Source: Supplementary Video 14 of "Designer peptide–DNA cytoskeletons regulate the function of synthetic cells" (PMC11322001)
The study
The authors build artificial cytoskeletons from self-assembling Fmoc-FF peptide fibres joined by DNA crosslinkers of different lengths and geometries, enclose them in cell-sized water-in-oil droplets, and test how the crosslinker affects the droplets. There are no living cells.

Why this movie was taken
It is one of a set comparing droplets with no crosslinker (FF), a short one (A′, 8 base pairs) and a longer one (Am-A′m, 25 base pairs) under heat. This one shows A′ (0.5 mol% crosslinker in the paper's droplet experiments). Green is the lipid dye Atto488-DOPE; red is Nile red, staining the peptide–DNA fibres. Droplets were heated to 50 °C on a confocal stage, with z-stacks about every 10 min for 180 min. The printed clock appears to be h:min (last frame 03:00). Several droplets of different sizes share the view; the caption mentions insets of regions of interest. The file opens on a black frame with a logo. No scale bar is visible in the frames checked; whether the images are projections is not stated.

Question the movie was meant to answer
What, if anything, happens to the droplets and the fibres inside them over time at 50 °C, and does it depend on droplet size?

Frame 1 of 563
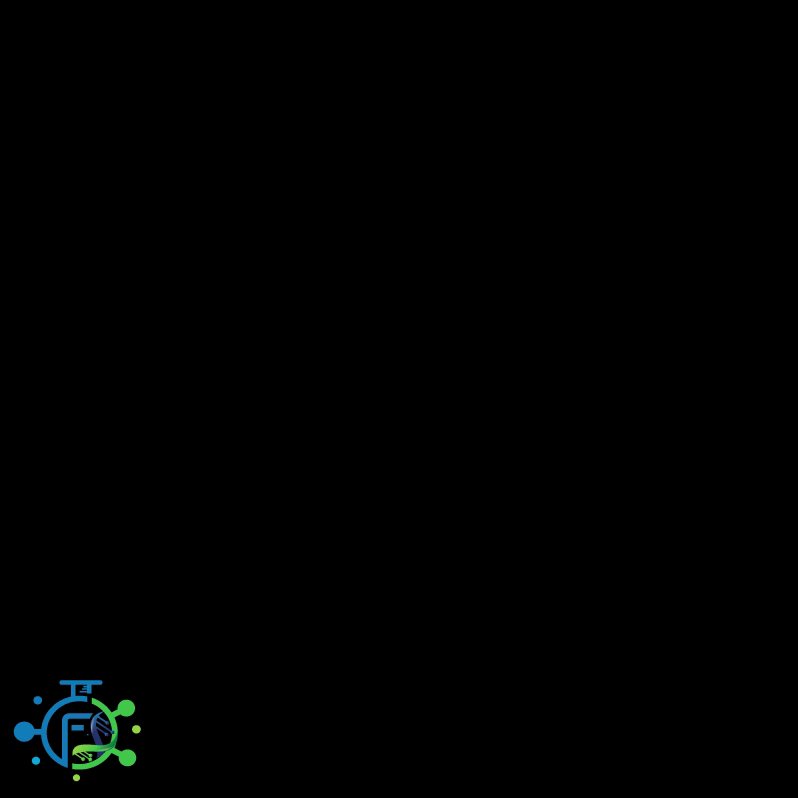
The system is a synthetic cell with nothing living in it: a water droplet in oil, bounded by a lipid layer and holding an artificial cytoskeleton. Fmoc-FF, a short aromatic peptide, is known to assemble into fibres through stacking of its aromatic groups and hydrogen bonding between its backbones. DNA carried on some of the peptides then joins fibre to fibre, much as crosslinking proteins join actin filaments. Here the link is A′, an 8-base-pair duplex at low dose, so the bridges should be short and sparse. Atto488-DOPE reports the droplet boundary, and Nile red reports the fibres because it fluoresces in hydrophobic surroundings, though it could also enter lipid or oil.

Holding the droplets at 50 °C for three hours tests both parts. So short a duplex probably melts or weakens at this temperature, and heat may also loosen peptide stacking, so the network could soften, dissolve or rearrange. The boundary could separately fail by coalescence or shrink as water is lost. Droplet size may matter because it sets the fibre supply and the surface-to-volume ratio.

The opening frame is a black title card with a logo, showing no droplet, fibre or clock, so the starting state cannot yet be judged.

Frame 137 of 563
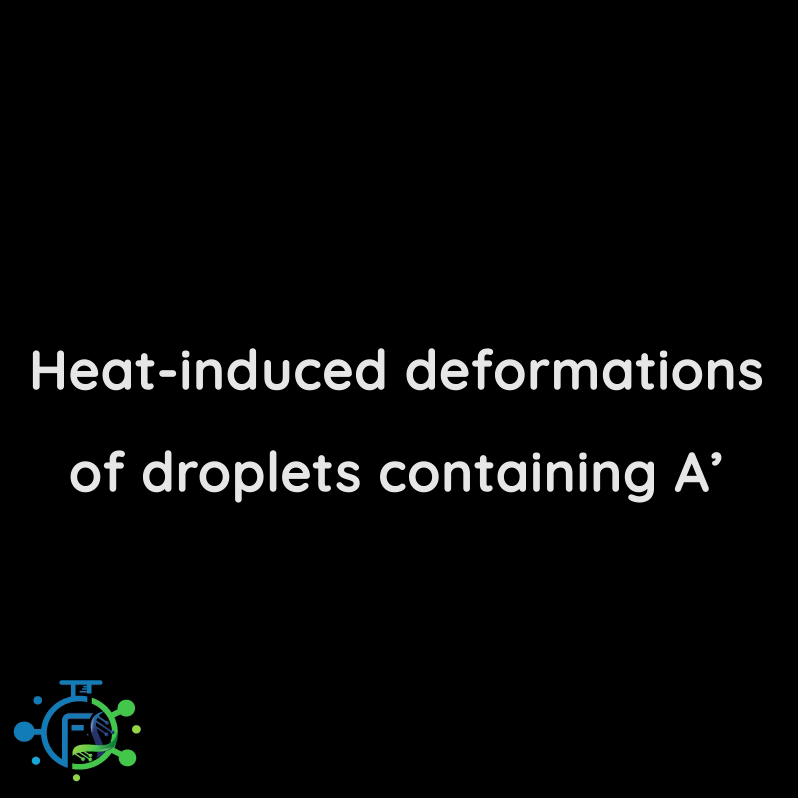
The droplets and their peptide–DNA fibres are still unseen, so nothing can yet be said about how they respond to heat. Only a title has appeared, naming "heat-induced deformations" of droplets containing A′, which is the authors' conclusion rather than something this movie has shown so far.

The claim does sharpen what to look for. Interfacial tension pulls a water droplet in oil toward a sphere, so a lasting departure from roundness needs something to oppose it. Stiff fibres or bundles could push outward on the lipid boundary, or the droplet could lose water and shrink onto a network that resists compression. Lipid crowding at a shrinking interface could also lower the tension and let the boundary buckle. If fibres are responsible, the Nile red signal should meet the Atto488-DOPE boundary where it bulges or flattens; contact between neighbouring droplets could also flatten them without any fibre force.

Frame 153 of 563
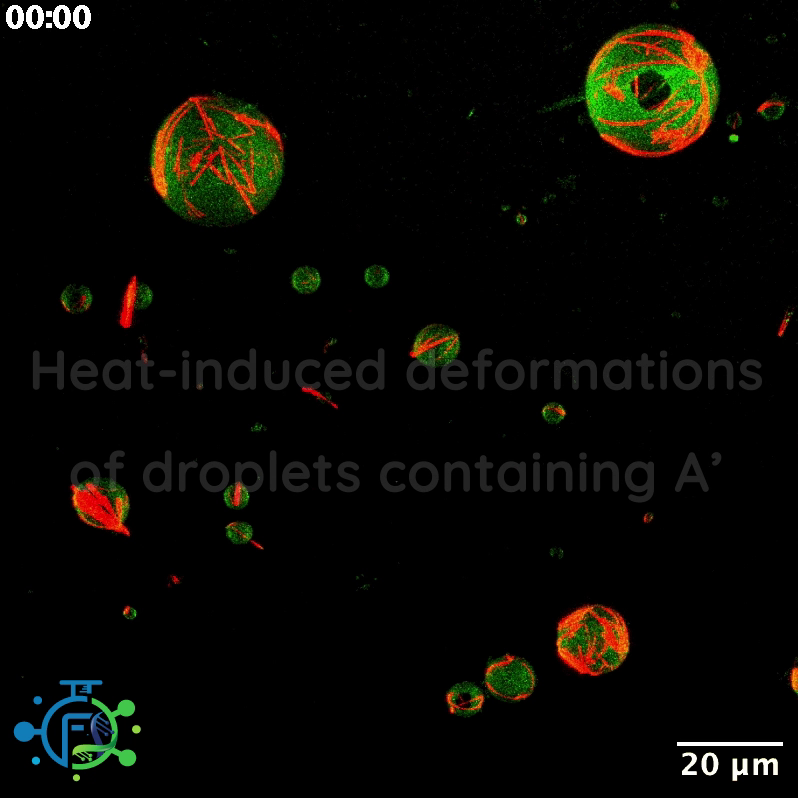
The peptide has already assembled into fibres at clock zero, and in the large droplets the boundary is containing them. In droplets about 25 µm across, Nile red marks straight bundles, some fanning from one point near the edge, and others curving along the boundary. These droplets stay round, so interfacial tension is probably bending or steering the fibres there.

Smaller droplets vary more. Some about 5 µm wide show little fibre signal and are round, while one about 10 µm wide is drawn to a point where a thick bundle reaches its edge. A rod roughly 10 µm long lies beside a droplet half that width, and may have pierced it, been left outside, or simply overlap it in view. Stiff bundles longer than the droplet would have to bend, push out or escape.

Some deformation therefore exists at the start, so only later change can be credited to heat. Lipid signal across whole droplets suggests a projection, which makes fibre depth uncertain.

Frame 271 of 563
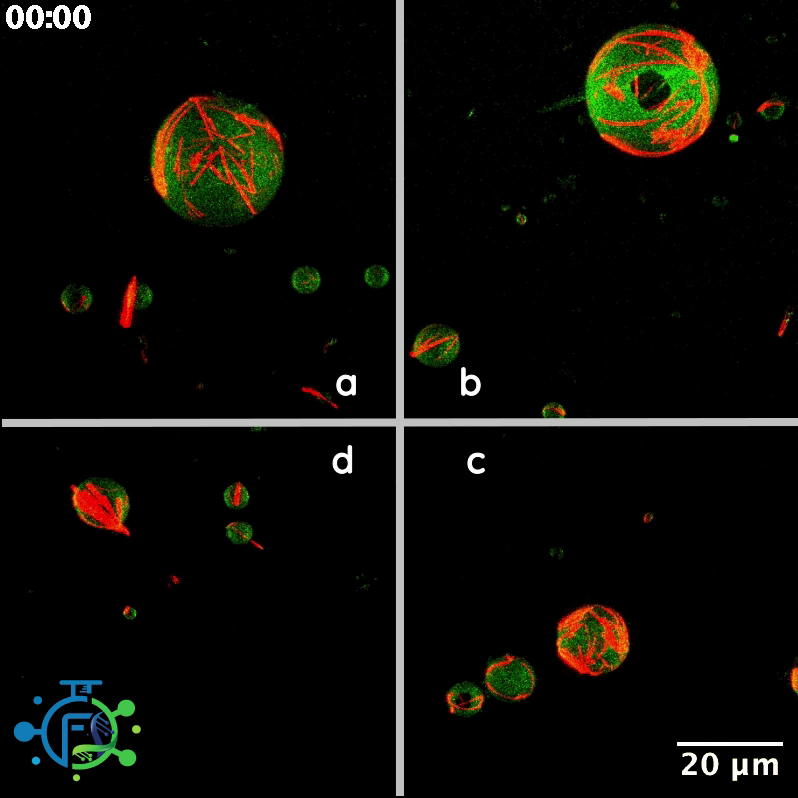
The droplets and fibres have not changed, because the clock still reads 00:00 and the same moment is held while four regions are marked out. The still therefore says nothing about how stable they are at 50 °C.

It does sharpen the baseline. In region c, a droplet about 13 µm wide carries a dense fibre layer near its boundary and looks slightly angular, while its 10 µm neighbour has only a thin rim of fibres and is nearly round. Fibre load thus varies between droplets as well as size, probably through uneven encapsulation, and could confound any size effect. In region d, a short rod outside a 5 µm droplet lines up with a faint fibre inside, which makes piercing plausible there, though overlap is still possible.

The large droplet in b lacks lipid signal at its centre, so the earlier reading needs narrowing: if this is a projection, it may miss part of the droplet's cap.

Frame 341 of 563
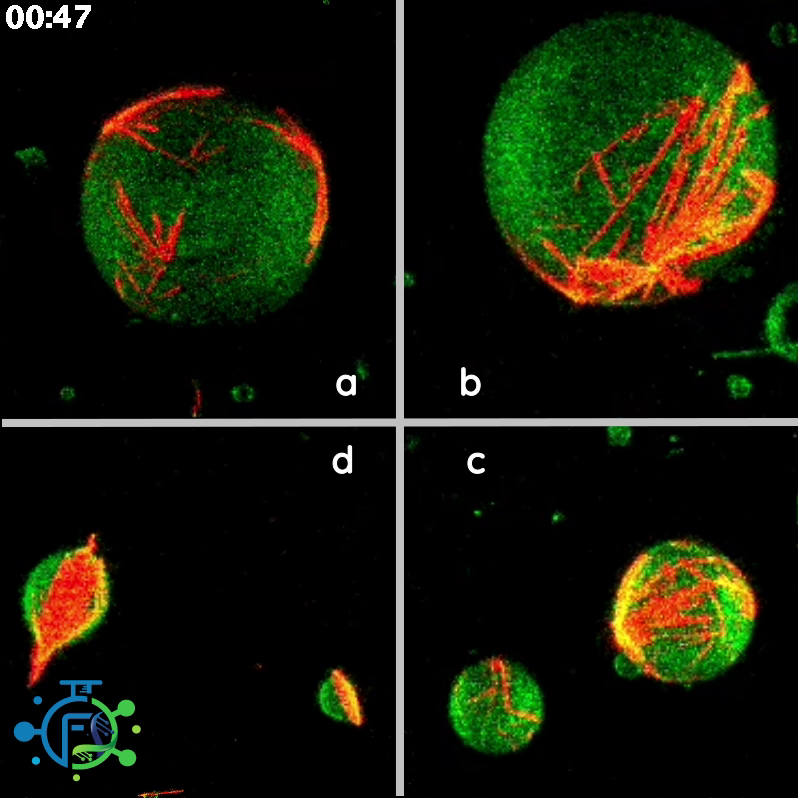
Heat has not dissolved the cytoskeleton, but the bundles shift position early: Nile red bundles persist at the 47-minute mark, so the peptide assemblies survive even if the short DNA bridges have probably weakened. In b, bundles spread around the boundary at 00:00 appear in two hubs by 00:15, which then draw closer until 00:47 and leave one side almost bare. That fits bundles sliding or turning within a softened network, though droplet rotation could mimic it. Once the enlargement of the view is discounted, a and b keep their diameters and near-spherical boundaries.

In d, the fibre-packed droplet swings round between 00:00 and 00:15 and then shows a bundle tip at each end. From 00:15 to 00:47 it loses about 15% of its width at unchanged tip-to-tip length, so its lipid boundary closes into a lemon shape around the bundle. Water loss onto a stiff strut fits this better than fibres stretching the boundary, which should lengthen the droplet. Its small neighbour looks round at 00:38 but half-moon-shaped at 00:47, with one bundle forming its flat side; this one may simply have turned.

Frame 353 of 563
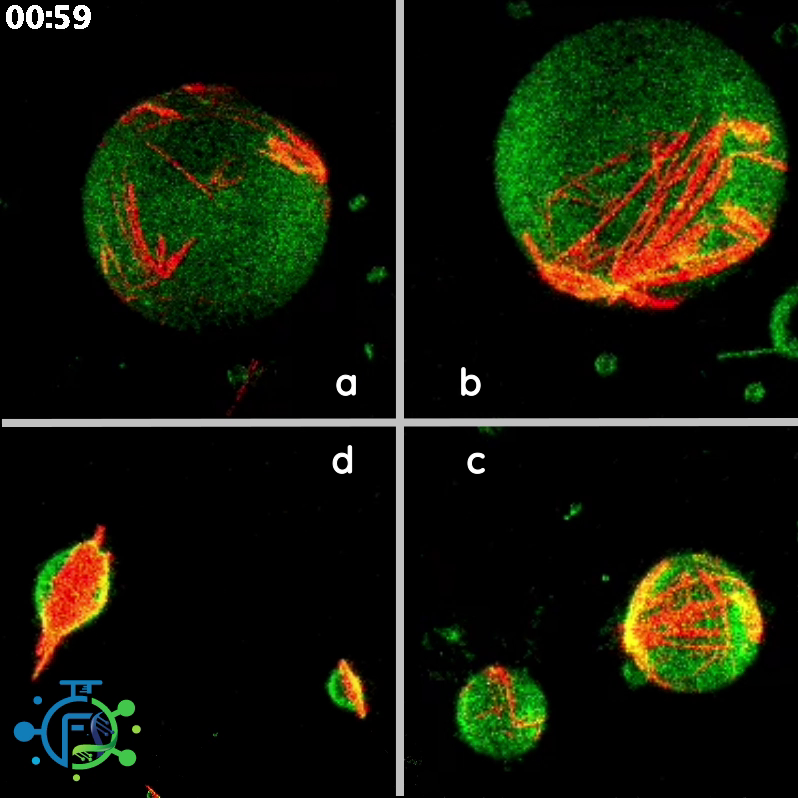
The cytoskeleton in the large droplet b turns as a unit between 00:47 and 00:59. Its fibre hub, the fan's far end and the loop on the rim all swing the same way by roughly 20°, so the bundles largely keep their spacing. This favours rotation of the whole network, perhaps with the droplet, over the bundle sliding suggested earlier. The bundles therefore still hold together, through residual DNA links, direct fibre sticking or plain entanglement. In droplet a, bundles along the rim shift and shorten in view, probably by tilting, while a V-shaped cluster stays intact.

The fibre-packed droplet in d keeps closing onto its bundle: it loses roughly another tenth of its width in these twelve minutes, while its tip-to-tip length holds and both tips protrude. Its small neighbour thins by a similar fraction beside a bundle of unchanged length, so its flat side is not just a chance view during rotation. Both changes fit water leaving around struts that do not shorten. The droplets in c look only a few percent narrower, near measurement error, and the large ones keep their size.

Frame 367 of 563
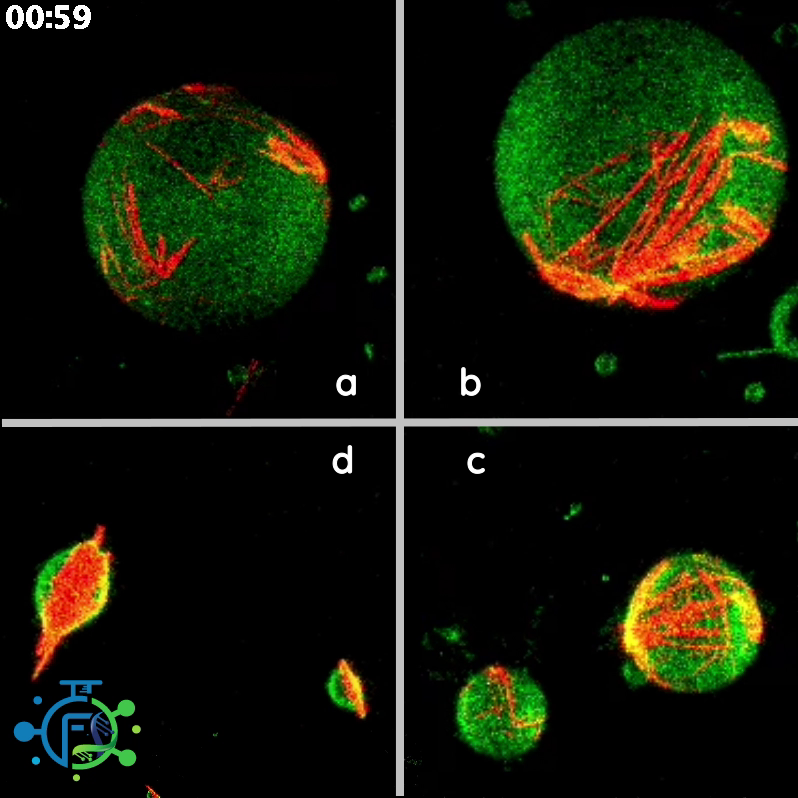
The droplets and fibres do not change here, because the clock stays at 00:59 and one z-stack is being held. The pause therefore says nothing about whether the network has stopped turning or the spindle shape in d is stable.

The held view does qualify the earlier description of the large droplets as simply round. Droplet a is slightly flattened on the side where a thick bundle lies along its boundary, and b has shallow, straighter stretches beside its fibre hub, while their fibre-poor sides stay smoothly curved. Stiff bundles may therefore be deforming large droplets locally, with interfacial tension keeping the rest round, though a projection could exaggerate such edges.

Beside b, a thin straight process reaches out from a small droplet and carries Atto488-DOPE with little visible Nile red. It could be a lipid tube or a lipid-coated fibre too thin to stain clearly; one time point cannot separate these.

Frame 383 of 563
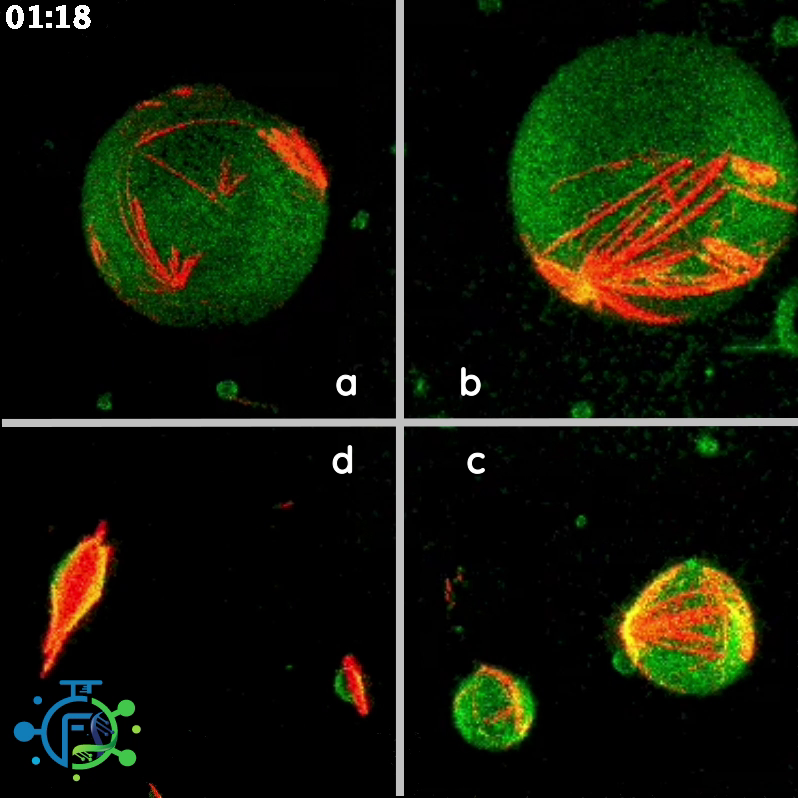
The small droplets are losing volume, and in the fibre-packed ones the lipid boundary is collapsing onto a cytoskeleton that does not shorten with it. In d, the spindle droplet keeps its tip-to-tip length from 00:59 to 01:18 but loses about a quarter of its width, as the fibre-free pocket beside the bundle nearly disappears. Its small neighbour's pocket also shrinks. This favours water loss onto a rigid bundle over fibres actively stretching the droplet.

The smaller, fibre-poor droplet in c narrows by roughly 8% and stays nearly round, whereas its larger, fibre-rich neighbour barely shrinks but turns angular, with a corner where bundles converge. That strengthens the tentative shrinkage noted earlier. Droplets a and b keep their diameters. Their lower surface-to-volume ratio explains part of this, but an equal loss per unit of surface should still have narrowed each by about 0.8 µm, as it did the small droplet, so droplets probably do not all lose water alike. Where the water goes, into the oil or into other droplets, is not visible.

In b, both fibre hubs swing the same way again, by roughly 10–20°, so the network still turns as a unit.

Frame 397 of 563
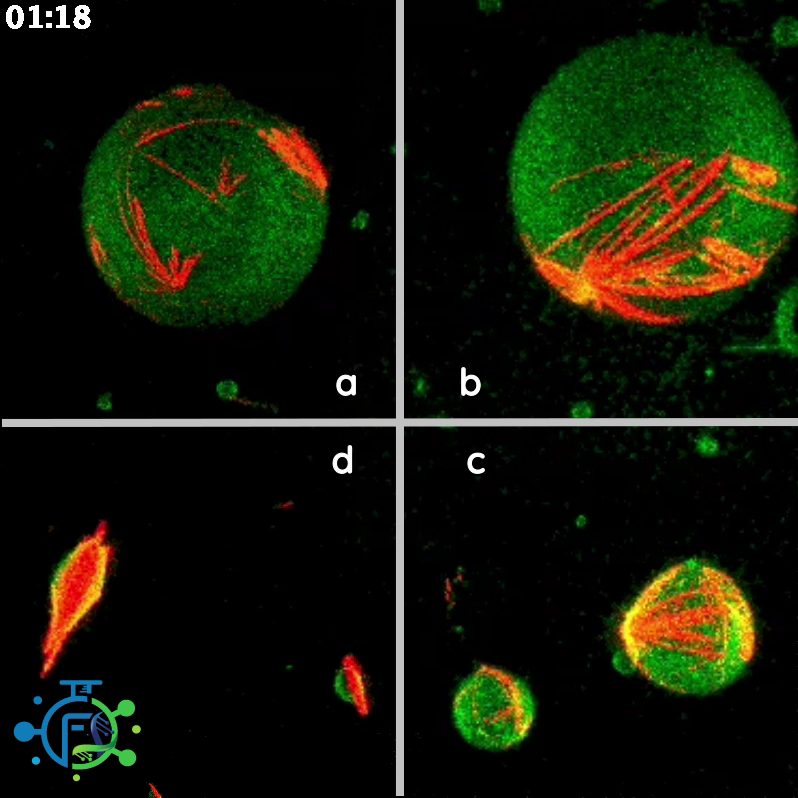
The droplets and fibres do not change, because the clock stays at 01:18 and one z-stack is being held. The pause therefore says nothing about whether water loss or network turning continues.

The held view does suggest why size matters: what probably counts is bundle length relative to droplet diameter. In b, the straight bundles of the fan span only about two-thirds of the droplet, so they can fit as chords and the boundary stays nearly round. In the larger droplet in c, a fan reaches almost from side to side, and the boundary forms a corner where its bundles converge, while the fibre-poor underside stays smoothly curved. In d, the bundle is as long as the droplet itself and sets its shape. The bundle tips there show Nile red with little Atto488-DOPE, so they may have pierced the boundary or carry a lipid coat too thin to detect.

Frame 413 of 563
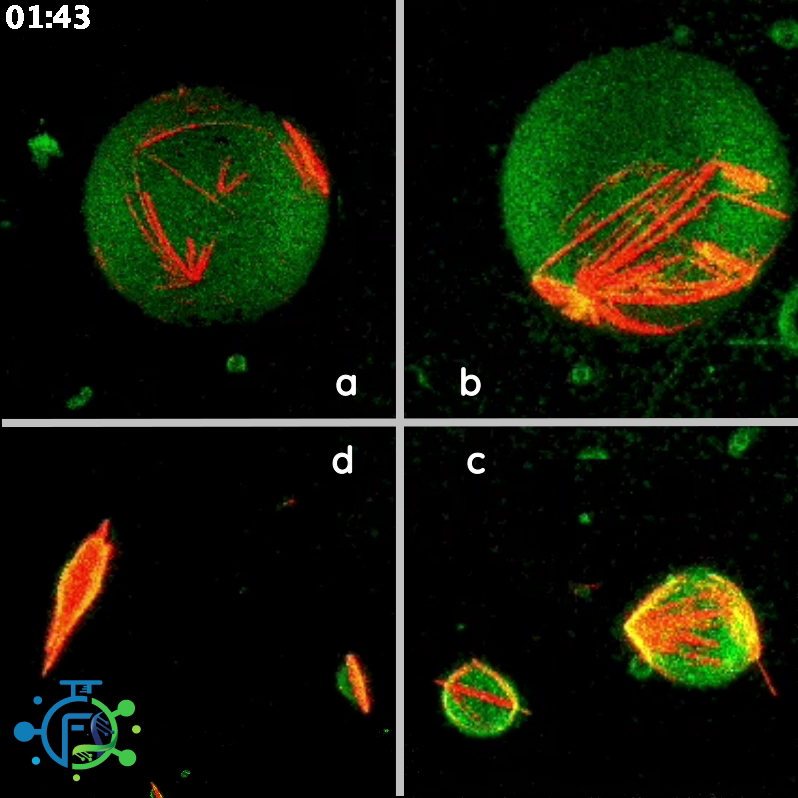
In the small droplets of c, stiff bundles now appear to be overcoming interfacial tension. The smaller droplet's rim bundle is curved at 01:18, lies along a flattened side at 01:34, and by 01:43 a straight rod crosses the droplet with both tips outside. A bent bundle probably straightened and broke through, though the droplet may have turned to show its flat face, or a fibre drifting in the oil may have landed on it. My earlier description of this droplet as fibre-poor therefore misses what matters: a single bundle longer than its diameter.

Its larger neighbour loses roughly a tenth of its height across the fan but almost none along it, and its corner sharpens into a teardrop. A thin fibre emerges opposite, just visible at 01:34 and longer by 01:43. This again fits water loss around bundles that resist compression.

The spindle in d loses roughly another eighth of its width at constant length. Droplets a and b keep their diameters, and b's network turns only a few degrees, now slightly backward, so its earlier turning looks like passive drift rather than a lasting directed motion.

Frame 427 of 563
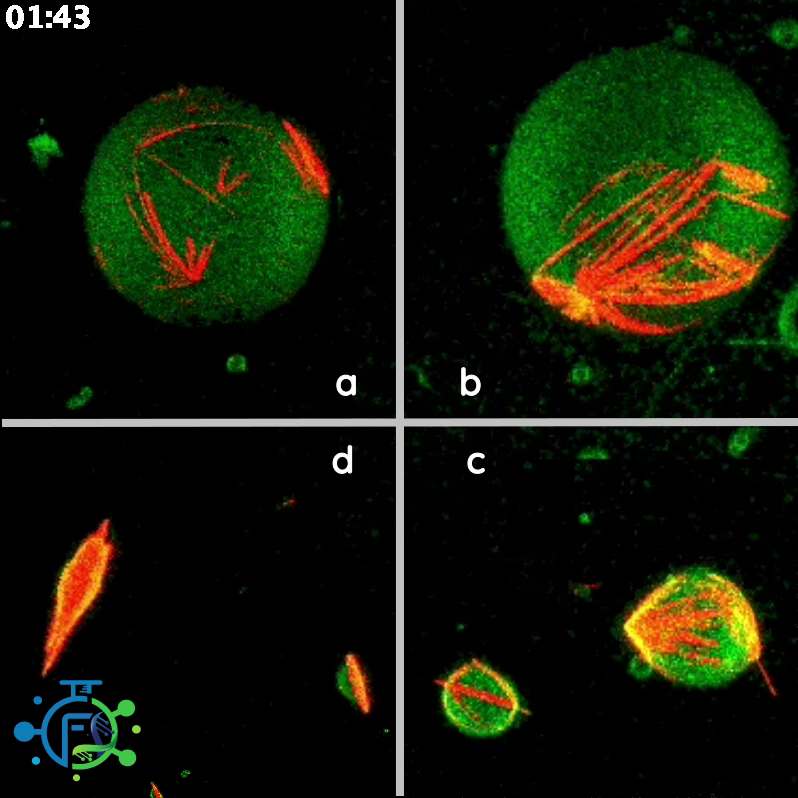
The droplets and fibres do not change here, because the clock stays at 01:43 and one z-stack is being held. The pause therefore says nothing about whether water loss, piercing or network turning continues.

The held view does suggest that fibres meet the boundary in two ways. In the larger droplet of c, many bundles converge and the Atto488-DOPE layer follows them into a point, so the load is probably shared and the interface stretches. The thin fibre opposite extends well outside with only faint Atto488-DOPE along it, and the boundary at its base is hardly drawn out, as expected if a single narrow tip breaks through and takes little lipid with it.

The smaller droplet's rod differs: the tip beyond one exit carries clear Atto488-DOPE, the other carries some, and the boundary comes to a slight corner there. Lipid probably wets or sheathes this rod, which favours a rod threaded through the droplet over one merely lying across it. Nile red still lines the angular rim above the rod, so my suggestion that the rim bundle itself straightened and broke through is less secure; it could be a separate bundle.

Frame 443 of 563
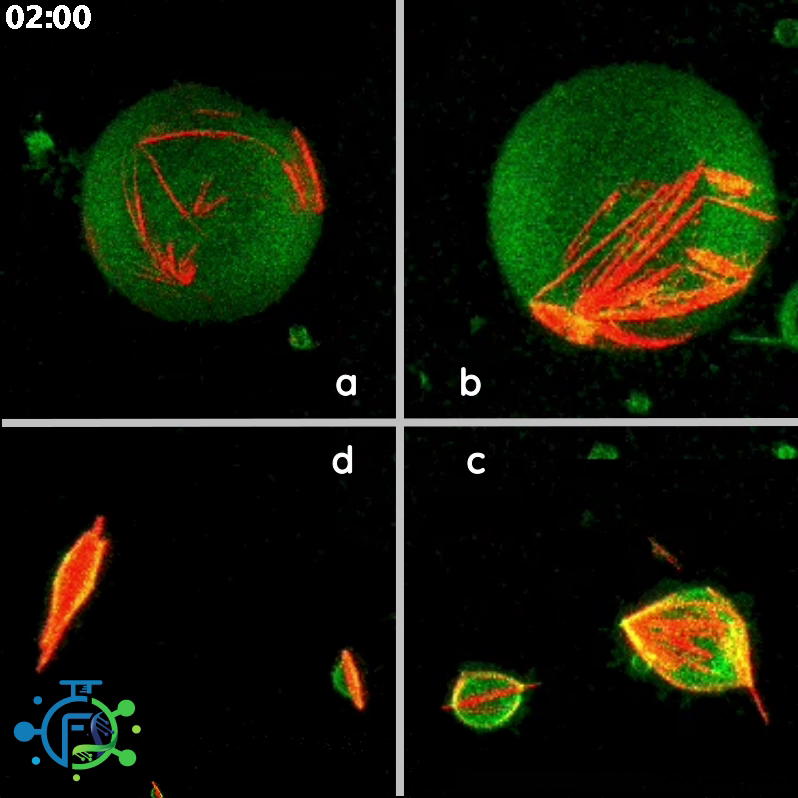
Both droplets in c are being reshaped along their longest bundles, and most of the change falls across the bundles, as expected when water loss shrinks a droplet around struts that do not shorten. The smaller one loses about a sixth of its height but little of its width between 01:43 and 02:00. Its rod keeps its length and turns by about 30° after 01:52, with the boundary now elongated along it and pointed at one exit. That strengthens the case for a rod threaded through the droplet, although a loose fibre still drifts in the oil nearby.

The outline of the larger droplet shrinks by about a tenth and gains a second pole, where the Atto488-DOPE boundary is now drawn toward the emerging fibre; the fibre and converging rim bundles may load it together.

The spindle in d barely changes, probably because little free water remains. Droplets a and b keep their size, and b's network swings back by roughly 5–10°, so its turning is reversible and probably passive.

